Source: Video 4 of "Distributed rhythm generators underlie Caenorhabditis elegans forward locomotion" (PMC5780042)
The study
The authors use targeted light, genetic ablation and laser lesions in C. elegans to ask where in the motor circuit the rhythm for forward body bending is generated.

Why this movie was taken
It belongs to tests of the B-type motor neurons, which have dorsal (DB) and ventral (VB) members. Worms carry a light-gated inhibitor (NpHR, halorhodopsin) in body wall muscles; green light on the neck relaxes muscles there. DB were killed earlier with the photosensitiser miniSOG (which also kills DA), most VB with an infrared laser. The text cites the movie for DB loss, VB loss and both; which of its four parts shows which, and whether a mock control is included, is not stated. Dark-field view, worm bright on black, in 17% dextran in a thin chamber. No colour reporter. "DLP OFF" in the label presumably means the light projector is off. Parts play one after another; the printed clock (about 16 s per part, 40 frames/s) appears to restart each time. No scale bar.

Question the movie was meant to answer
How do different body regions bend before and during neck illumination, and does this depend on which motor neurons were removed?

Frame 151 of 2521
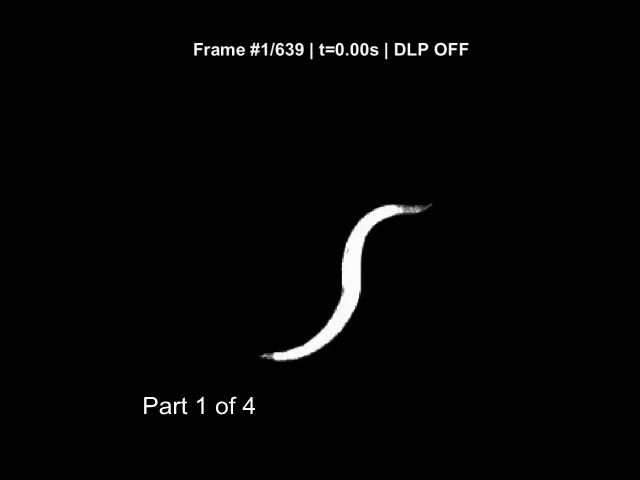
The worm crawls by bending: body wall muscles contract on one side, dorsal or ventral, and relax on the other against a pressurised interior and elastic cuticle. In intact worms, cholinergic DB and VB neurons excite dorsal and ventral muscle during forward movement, GABAergic D-type neurons inhibit the opposing side, and AVB interneurons drive the B class through gap junctions. Earlier work showed that B neurons also respond to bending of the body in front of them, so each bend can pass tailward.

The opening card names this worm as a mock control: it carries miniSOG, wCherry and muscle NpHR, but no neurons were ablated. Its bending is therefore the reference for worms that lack B neurons.

The experiment will interrupt the chain of bends. Green light on the neck will activate NpHR, a chloride pump, hyperpolarising muscle and flattening the local bend. If the tail merely follows the head, its bending should weaken too; if posterior circuits make their own rhythm, it may continue.

At 0.00 s the projector is off, so neck muscle should be uninhibited. The body holds two opposite bends in a smooth S, so muscle on opposite sides is probably active in different regions. The dimmer, mottled, tapered end is probably the head, because the pharynx scatters less light than the gut. A single posture cannot reveal rhythm or travel direction.

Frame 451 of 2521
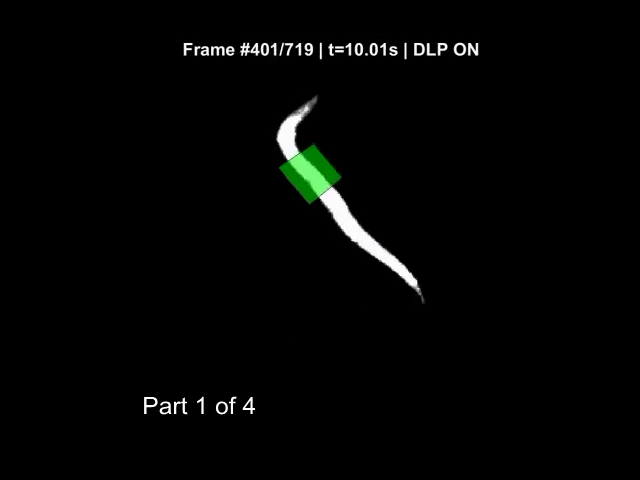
NpHR relaxes the neck muscle and splits this intact control worm into two parts that bend at different rates. Before light, deep bends run from head to tail about 1.4 times per second, each taking roughly half a second to cross the body, so all regions share one rhythm. Light begins between 6.00 and 6.15 s and the neck soon straightens, keeping about a third of its earlier curvature.

The head then slows to about one cycle every two seconds and bends more deeply. Loss of neck feedback could delay its switching; a relaxation-oscillator model makes each switch depend on proprioception (PMC8560089), but that link is a guess here.

The posterior body does not beat at first: it keeps shallow bends to one side until about 8 s. It then starts to alternate quickly, with bends to one side at 8.33, 8.83, 9.17 and 9.50 s, while the head completes less than one cycle. A wave launched before light would have left the tail by then, so posterior circuits probably supply this timing. NpHR silences only muscle, so neurons could still carry signals past the neck.

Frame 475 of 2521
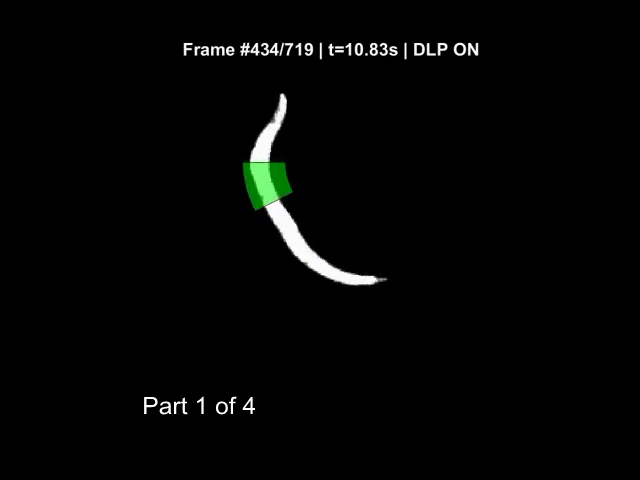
The posterior body is bending on its own schedule while the lit neck stays nearly straight. At 10.01 s a shallow bend occupies its rear half; at 10.16 s an opposite bend rises just behind the neck and reaches near the tail by 10.33 s. The first-side bend is back at mid-body by 10.51 s, deeper, and then shifts more slowly toward the tail. That is roughly one cycle in half a second, still travelling tailward. The head stays flexed toward one side throughout, with only its tip beginning to reverse by 10.66 s.

A leftover wave or recoil would not easily rebuild alternating bends several seconds into inhibition, so posterior motor circuits probably supply their own timing. The last, deeper bend is toward the same side as the head's held flexion, so it may add a slow signal from the head to the fast rhythm. NpHR silences only muscle, so neurons could carry such a signal past the neck; slight neck curvature also leaves some mechanical coupling.

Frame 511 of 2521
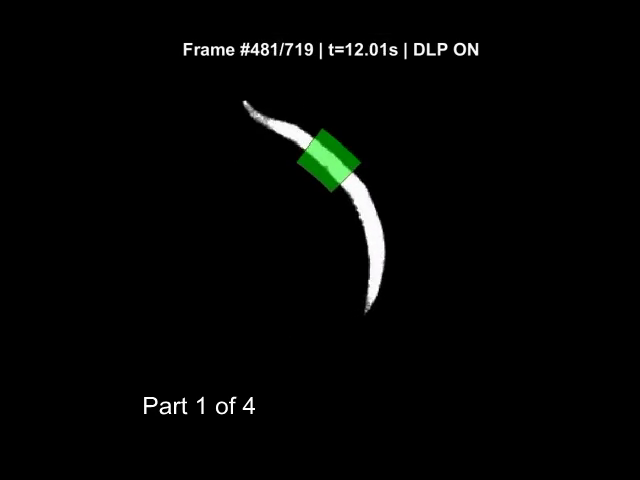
The posterior body switches sides again while NpHR keeps the neck nearly straight, but now mostly at the head's slow pace. The deep rear bend at 10.83 s is gone by 11.01 s, so muscle on that side has probably relaxed, helped by elastic recoil. The opposite bend is clearest toward the tail at 11.16 s, almost vanishes by 11.50 s, then rebuilds and fills the body from just behind the neck to the tail by 12.01 s. The dip in the middle may be the fast rhythm, weakened but not lost.

The head flexes toward the same side as this slow bend, hooks tightly by 11.66 s, then unwinds, its tip reversing by 12.01 s. Over the lit period, rear bending tracks head bending moderately, about a third of a second later, so some head signal probably crosses the relaxed neck through neurons or residual mechanics.

The posterior body therefore seems to mix two drives, a slow one shared with the head and a faster one of its own, which would explain its uneven timing.

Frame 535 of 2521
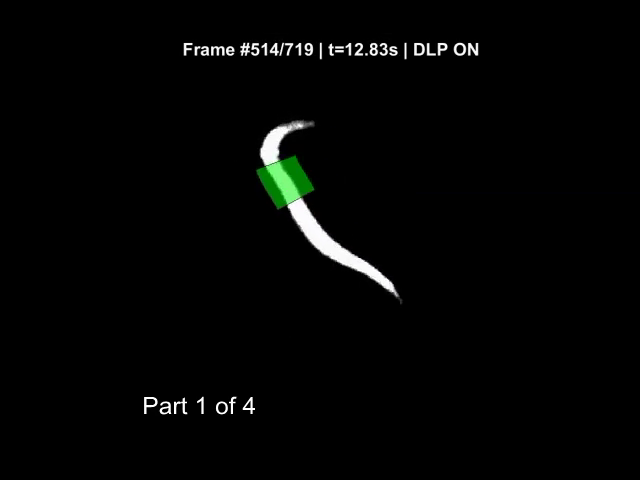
The posterior body has returned to fast, tailward bending and now cycles while the head holds one bend. The bend that filled the rear body at 12.01 s drains into the tail by 12.16 s, and the opposite bend occupies mid-body by 12.33 s. A new first-side bend forms just behind the neck at 12.51 s and spreads through mid-body by 12.66 s. By 12.83 s it sits at the tail with the opposite bend again ahead of it, nearly repeating the 12.33 s posture.

That half-second cycle matches the one around 10.2 s, so the fast rhythm comes and goes on top of slower swings. The head meanwhile reverses once, then stays flexed to that side and tightens.

Posterior muscle is therefore not copying head bends one for one across the relaxed neck, which favours a separate posterior rhythm generator. This control worm keeps all its motor neurons, so the movie does not show which class drives it. A fast neural signal that does not show in head movement remains possible.

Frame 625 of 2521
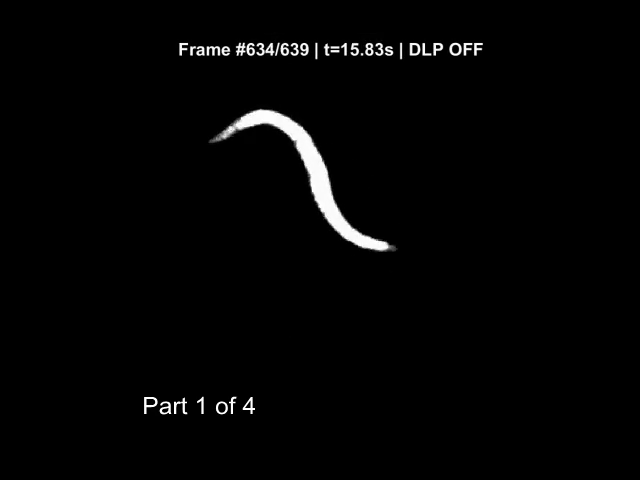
Neck muscle recovers from NpHR inhibition and the worm rejoins its two halves into one deep, whole-body wave. While the light is still on, the rear body makes one of its deepest bends near 13.16 s, toward the side of the head's long flexion, then alternates quickly again by 13.5 to 14.0 s as the head reverses. Light ends between 14.01 and 14.16 s, and a strong bend runs through the neck by 14.33 s. Chloride pumping by NpHR stops almost at once in the dark, so muscle can respond again to its motor drive.

Deep alternating bends then start behind the head and travel to the tail, and neck and rear share one rate of about 1.3 cycles per second. That is close to the rate before light. The head, which had slowed to about one cycle every two seconds under light, speeds up again together with the rest.

The neck defect was therefore reversible. Restored coupling probably lets anterior bends entrain the posterior body and neck bending pace the head, but recovery alone does not rule out independent posterior timing.

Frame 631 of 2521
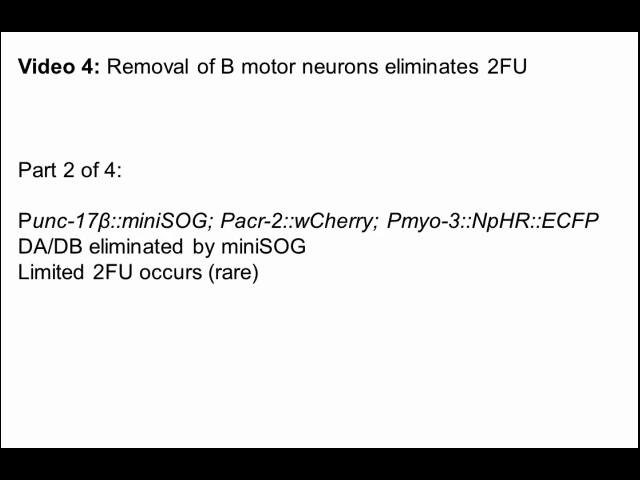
No worm is in view: a title card introduces a second animal, in which miniSOG has eliminated DA and DB, the cholinergic neurons that excite dorsal muscle in backward and forward movement. Under blue light miniSOG makes reactive oxygen that kills the cells expressing it. NpHR sits in body wall muscle through the myo-3 promoter, and wCherry probably marks cholinergic motor neurons.

VB should remain to drive ventral bends. Dorsal bending would then have to come from other inputs, perhaps AS neurons, which innervate dorsal muscle and VD neurons (PMC6173582), together with release from D-type inhibition.

The card says "limited 2FU (rare)", meaning two-frequency undulation, with head and tail bending at different rates. The control worm's slow head and faster posterior body fit that term. This second animal is a selected, unusual outcome, so it cannot show how often the rhythm survives.

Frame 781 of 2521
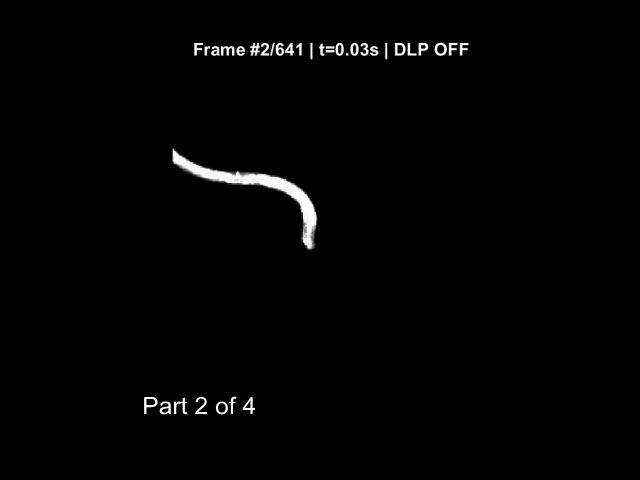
The DA/DB-ablated worm starts its trial holding two opposite bends, a deep one toward the fully visible end and a shallow one along the rest. One bend must be dorsal and the other ventral, so losing these dorsal exciters has not locked the body into a purely ventral curl. The projector is off at 0.03 s, so NpHR is not shaping this posture.

The dorsal bend may come from AS neurons, or from head motor neurons if it lies near the head. Dorsal muscle could also contract more when VB activity falls and DD inhibition lifts. Elastic recoil straightens a bent body but would not by itself carry it past straight.

The posture could also be a held or passive shape, since a single moment shows neither rhythm nor wave direction. I cannot yet tell head from tail, and the far end looks cut off, so some of the body may be missing from view.

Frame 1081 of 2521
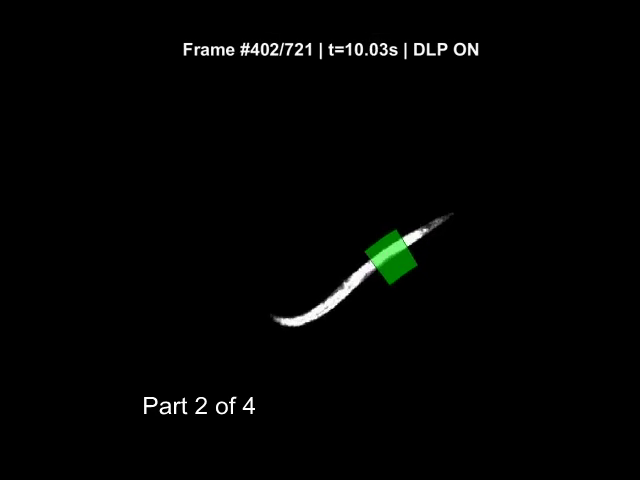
The worm without DA and DB still makes a forward wave, and under neck light its rear body briefly bends more often than its head. Before light, alternating bends leave the head about 1.6 times per second and travel tailward, but they fade on the way: the swing in the rear body is about a quarter of that in the anterior body. The tail never reverses. In the intact control the wave kept nearly half its depth to the tail, so weak posterior drive fits the loss of DB.

Light begins between 5.85 and 6.03 s, and NpHR probably relaxes the neck, which becomes nearly straight. The head slows and bends more deeply. The rear body first follows it about a third of a second later, reversing fully near 7.0 s and back by 7.4 s.

From about 8.6 to 9.9 s the head stays on one side, while the mid-body bends, slightly reverses, bends again and relaxes, with peaks near 8.7 and 9.4 s. These two extra bends, at about 1.5 per second, fit the card's limited two-frequency undulation. They are few and shallow, and a neural signal that does not show in head movement remains possible. The lasting tail curve may be ventral bias without DB, though the dorsal side is unidentified.

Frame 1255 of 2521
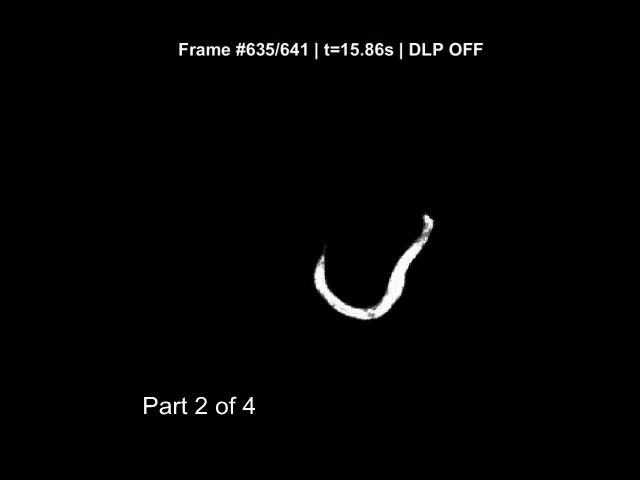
Posterior body muscle bends deeply to both sides while NpHR keeps the neck nearly straight, even though this worm lacks DA and DB. A strong bend fills the body behind the neck at 11.03 s and is reduced to a shallow tail curve by 12.03 s. An opposite bend then grows at mid-body and tightens into a hairpin by about 13.4 s. One of these must be dorsal, so another source, perhaps AS neurons or relief from DD inhibition, can support it. The tail end does not reverse under light, so a one-sided bias there remains.

The head switches first, near 11.4 s, and the rear body about 0.6 s later, so head and rear are now swinging at the same slow rate. This is delayed following or shared timing, not a second frequency. The hairpin deepens while the head unbends, which still favours some local posterior drive.

Light ends between 13.86 and 14.03 s, but the hairpin holds until about 14.4 s. A neck bend at 14.86 s reaches the rear by 15.86 s, so tailward propagation returns, more slowly than before light. This single animal, with ablation taken from the card, suggests that bends can pass tailward without a full set of DA and DB.

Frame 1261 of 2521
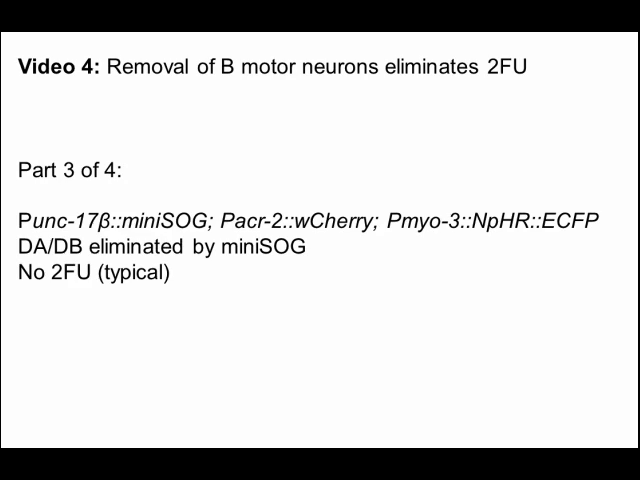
No worm is in view: a card introduces another trial with the same genotype and DA/DB ablation as Part 2, but labelled "No 2FU (typical)". VB should survive in both, so the useful comparison is between a rare outcome and the common one after the same treatment. If posterior rhythm usually fails without DB, VB alone probably drives it poorly, perhaps because alternation needs strong dorsal excitation or because the weakened circuit sits near its threshold for oscillating. The rare success could reflect a few surviving DB cells or compensation by AS neurons.

The heading's claim that removing B neurons eliminates 2FU is the authors' conclusion; DA loss and general weakness are also possible contributors. The test under neck light is whether posterior bends fade, or persist only at the head's frequency.

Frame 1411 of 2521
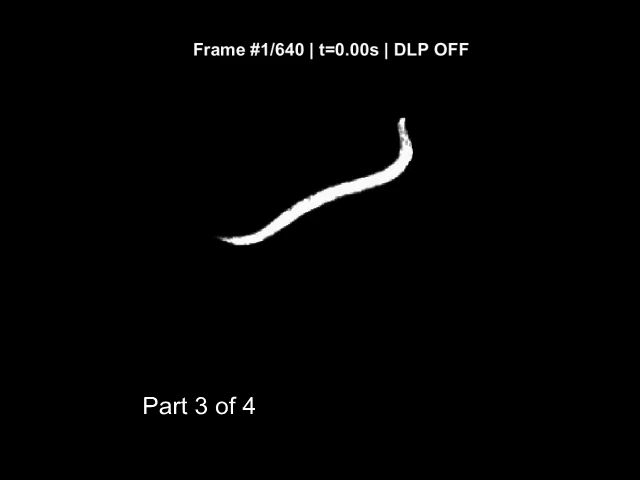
The DA/DB-ablated worm chosen as the typical case starts with its muscle uninhibited by NpHR, since the projector is off at 0.00 s. Its body still alternates sides: a strong bend near one end, a shallow opposite curve through mid-body, and a modest bend near the other end on the same side as the first. Some dorsal bending therefore survives, or is at least held, without DB, as in the Part 2 animal.

The strongly bent, blunter end is probably the head, because its dim, mottled look would fit the pharynx, which scatters less light than the granule-filled gut. The lit neck must confirm this. If correct, head motor circuits bend the front well while the mid-body follows weakly, as expected with reduced B-neuron drive.

Part 2 also began with a deep anterior and shallow rear bend, so this posture does not separate rare from typical outcomes, nor show rhythm or wave direction.

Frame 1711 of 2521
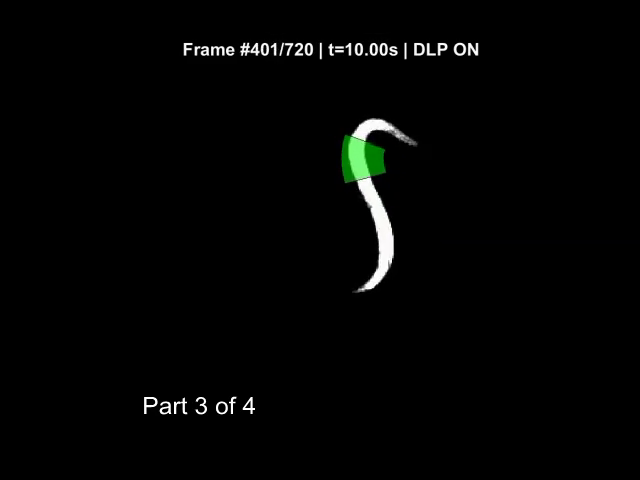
The head of this DA/DB-ablated worm drives a clear forward wave, but the wave dies before the rear body, even before the neck is inhibited. Bends leave the head about 1.3 times per second, still reverse the mid-body, and have almost no swing left near the tail, which stays curved to one side throughout. The lit neck confirms the mottled end as the head.

If that side is ventral, the bias makes sense: VB should still excite ventral muscle and, through DD, inhibit dorsal muscle, while losing DA and DB removes much of the excitation of VD, which normally restrains ventral muscle. AS neurons can still excite VD (PMC6173582), and dorsal and ventral cannot be told apart here, so this remains a guess.

Light begins between 6.00 and 6.15 s. The head slows to about one cycle in two seconds, as in the control, hooking one way until nearly 8 s and then the other. The rear bend only deepens slowly, with quick fluctuations about a tenth as large as in the control, so no second rhythm appears. By 10.00 s the neck curves with the head's hook, so inhibition may be incomplete or the head may bend it passively. The missing alternation fits loss of posterior rhythm or of its dorsal output.

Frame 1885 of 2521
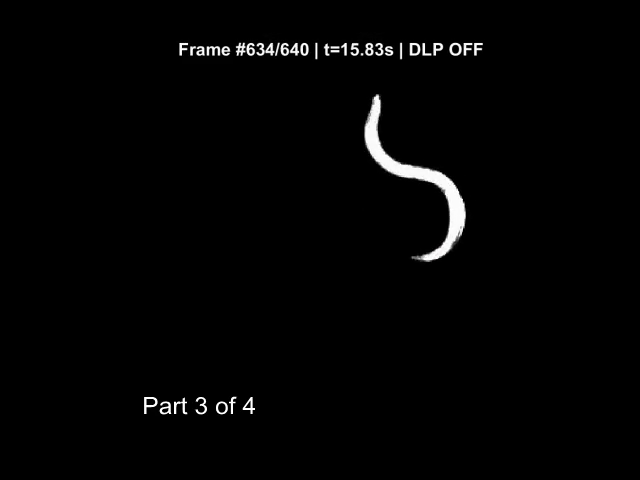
The rear body of this DA/DB-ablated worm never reverses while the head keeps beating. Under neck light the head hooks one way at 12.83 s and the other by 13.83 s, yet the tail region stays curved toward one side. Near 11.0 s a head bend passes through the partly curved neck into the mid-body and dies there, so some head drive still crosses. The rear bend only shifts and changes strength, flattening by 13.83 s, which could be weak following of the head. It makes no fast cycle, so no second rhythm is evident.

Light ends between 14.01 and about 14.2 s, and neck muscle is freed from NpHR. The rear bend broadens by 14.83 s, and by 15.83 s it deepens opposite a new anterior bend. Restored coupling probably lets head-driven activity strengthen posterior bending, so this muscle was not simply too weak to contract on that side.

The one-sided tail bias spans the whole trial, so neck inhibition did not create it. Losing 2FU may therefore reflect poor dorsal output without DB, if the bias is ventral, rather than loss of the rhythm generator itself.

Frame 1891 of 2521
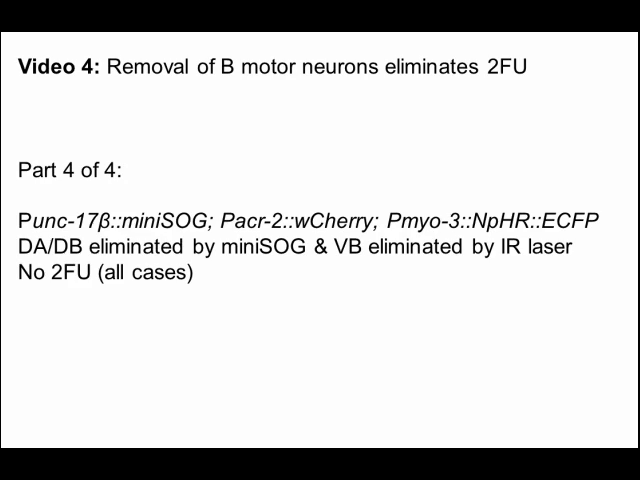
No worm is in view: the card introduces an animal in which miniSOG has killed DA and DB and an infrared laser has removed VB, labelled "No 2FU (all cases)". Infrared heating kills neurons one by one, and wCherry probably showed the laser where each VB lay. With both B classes gone, AS, VA and D-type neurons should remain along the body, with head motor neurons in front. The background says most VB were removed, so a few may survive.

The step from rare to never, with no case count given, suggests VB helped support the exceptional rhythm in Part 2. General weakness or laser damage could also contribute.

This worm can test my guess about Part 3: if VB caused a ventral tail bias, losing VB should weaken it. Part 1 is the mock control and no VB-only animal is shown, so VB's separate role cannot be judged here.

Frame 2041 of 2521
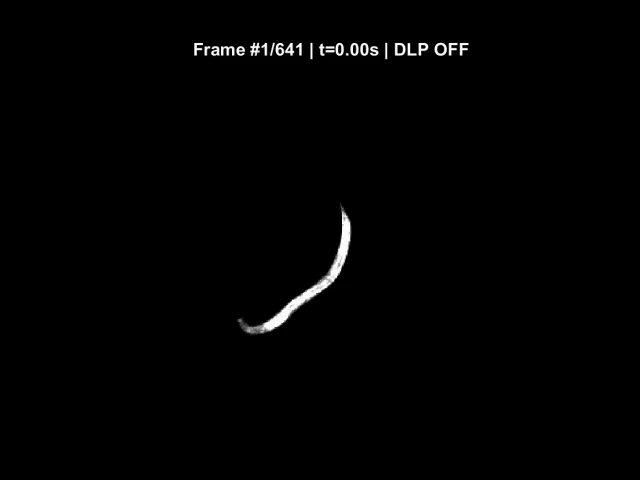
Muscle in this worm, treated to remove DA, DB and VB, can still hold bends on both sides before neck inhibition, with the projector off at 0.00 s. The dim, mottled end, probably the head as in Part 3, hooks strongly. The body just behind it is nearly straight with a faint opposite curve, and the rear half makes a broad, even bend toward the same side as the head. Head motor neurons are probably driving the hook, because they are not targets of the VB laser and lie ahead of most B-neuron territory. The weak opposite curve behind the head fits poor B-neuron drive.

The Part 3 worm also began with head and tail bent to the same side, but there the rear bend was confined to the tail end. Removing VB has therefore not obviously abolished a held rear bend. AS or VA neurons, a few surviving VB, or passive bending could produce it. This does not yet refute my idea of a VB-driven tail bias, since dorsal and ventral are unidentified and the bend may soon reverse. One posture cannot show rhythm or wave direction.

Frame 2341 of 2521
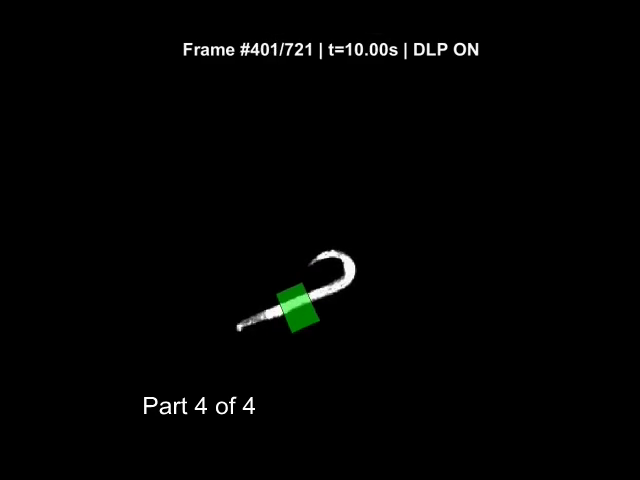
Posterior body muscle in this worm holds one bend instead of alternating, while the head keeps flexing. Before light, the head reverses repeatedly, at roughly 0.7 cycles per second, half the control's rate. Its bends reach the neck as brief curves near 1.0 and 2.4 s that fade without passing mid-body. From about 3.5 s the neck holds a deep bend, while the rear bend tightens steadily on one side. Front and rear thus settle into a fixed posture, as if the bends can no longer hand over.

Light begins between 6.00 and 6.15 s, and the held neck bend is nearly gone by 6.3 s. Such quick straightening is what NpHR should cause if active muscle was maintaining the bend. The head goes on making small flexions about once per second, mostly to one side, with its tip hooking the other way by 10.00 s. The rear hook scarcely changes and shows no quick reversals, so no posterior rhythm is visible.

An undriven body should recoil toward straight, so the rear hook probably also reflects steady contraction, perhaps from AS, VA or surviving VB. Its persistence weakens my idea that VB caused Part 3's tail bias.

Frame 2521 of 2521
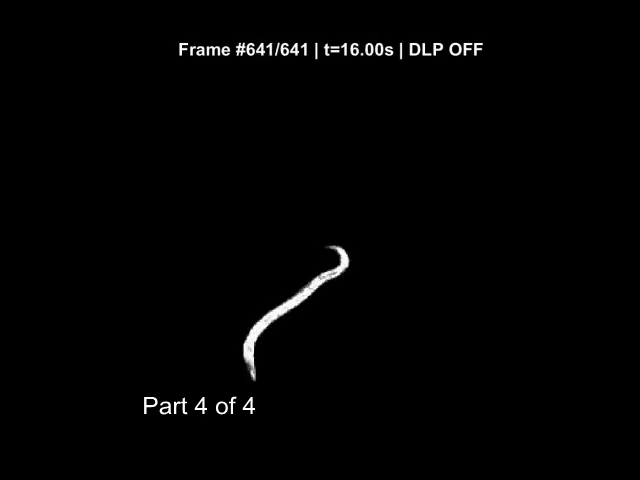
The rear body can still bend to the other side without most of its B neurons, but only once and slowly. The head flexes to that side from about 10.2 s. The front of the rear hook opens, and an opposite bend appears behind the lit neck by 10.8 s, deepens through 12.8 s, moves tailward near 13.2 s and has shrunk ahead of the tail hook by 14.0 s. The tail itself never reverses; its hook loosens until about 12 s, then tightens beyond its earlier depth.

Because the head turned first, residual coupling could have started this bend. AS, VA or surviving VB neurons could also drive it; A-type neurons can generate rhythm for backward movement (PMC5780044), but no such rhythm appears here. One bend over about three seconds, with no quick cycles within it, is not a second rhythm.

Light ends between 14.00 and about 14.2 s. The neck bends strongly by 14.5 s and reverses by 15.5 s, so its muscle has recovered, yet the mid-body stays nearly straight and the tail hooked. The control quickly regained deep waves, so weak propagation here probably reflects missing motor drive more than lasting NpHR inhibition. DA loss or laser damage could contribute; these trials alone cannot assign the rhythm to B neurons.

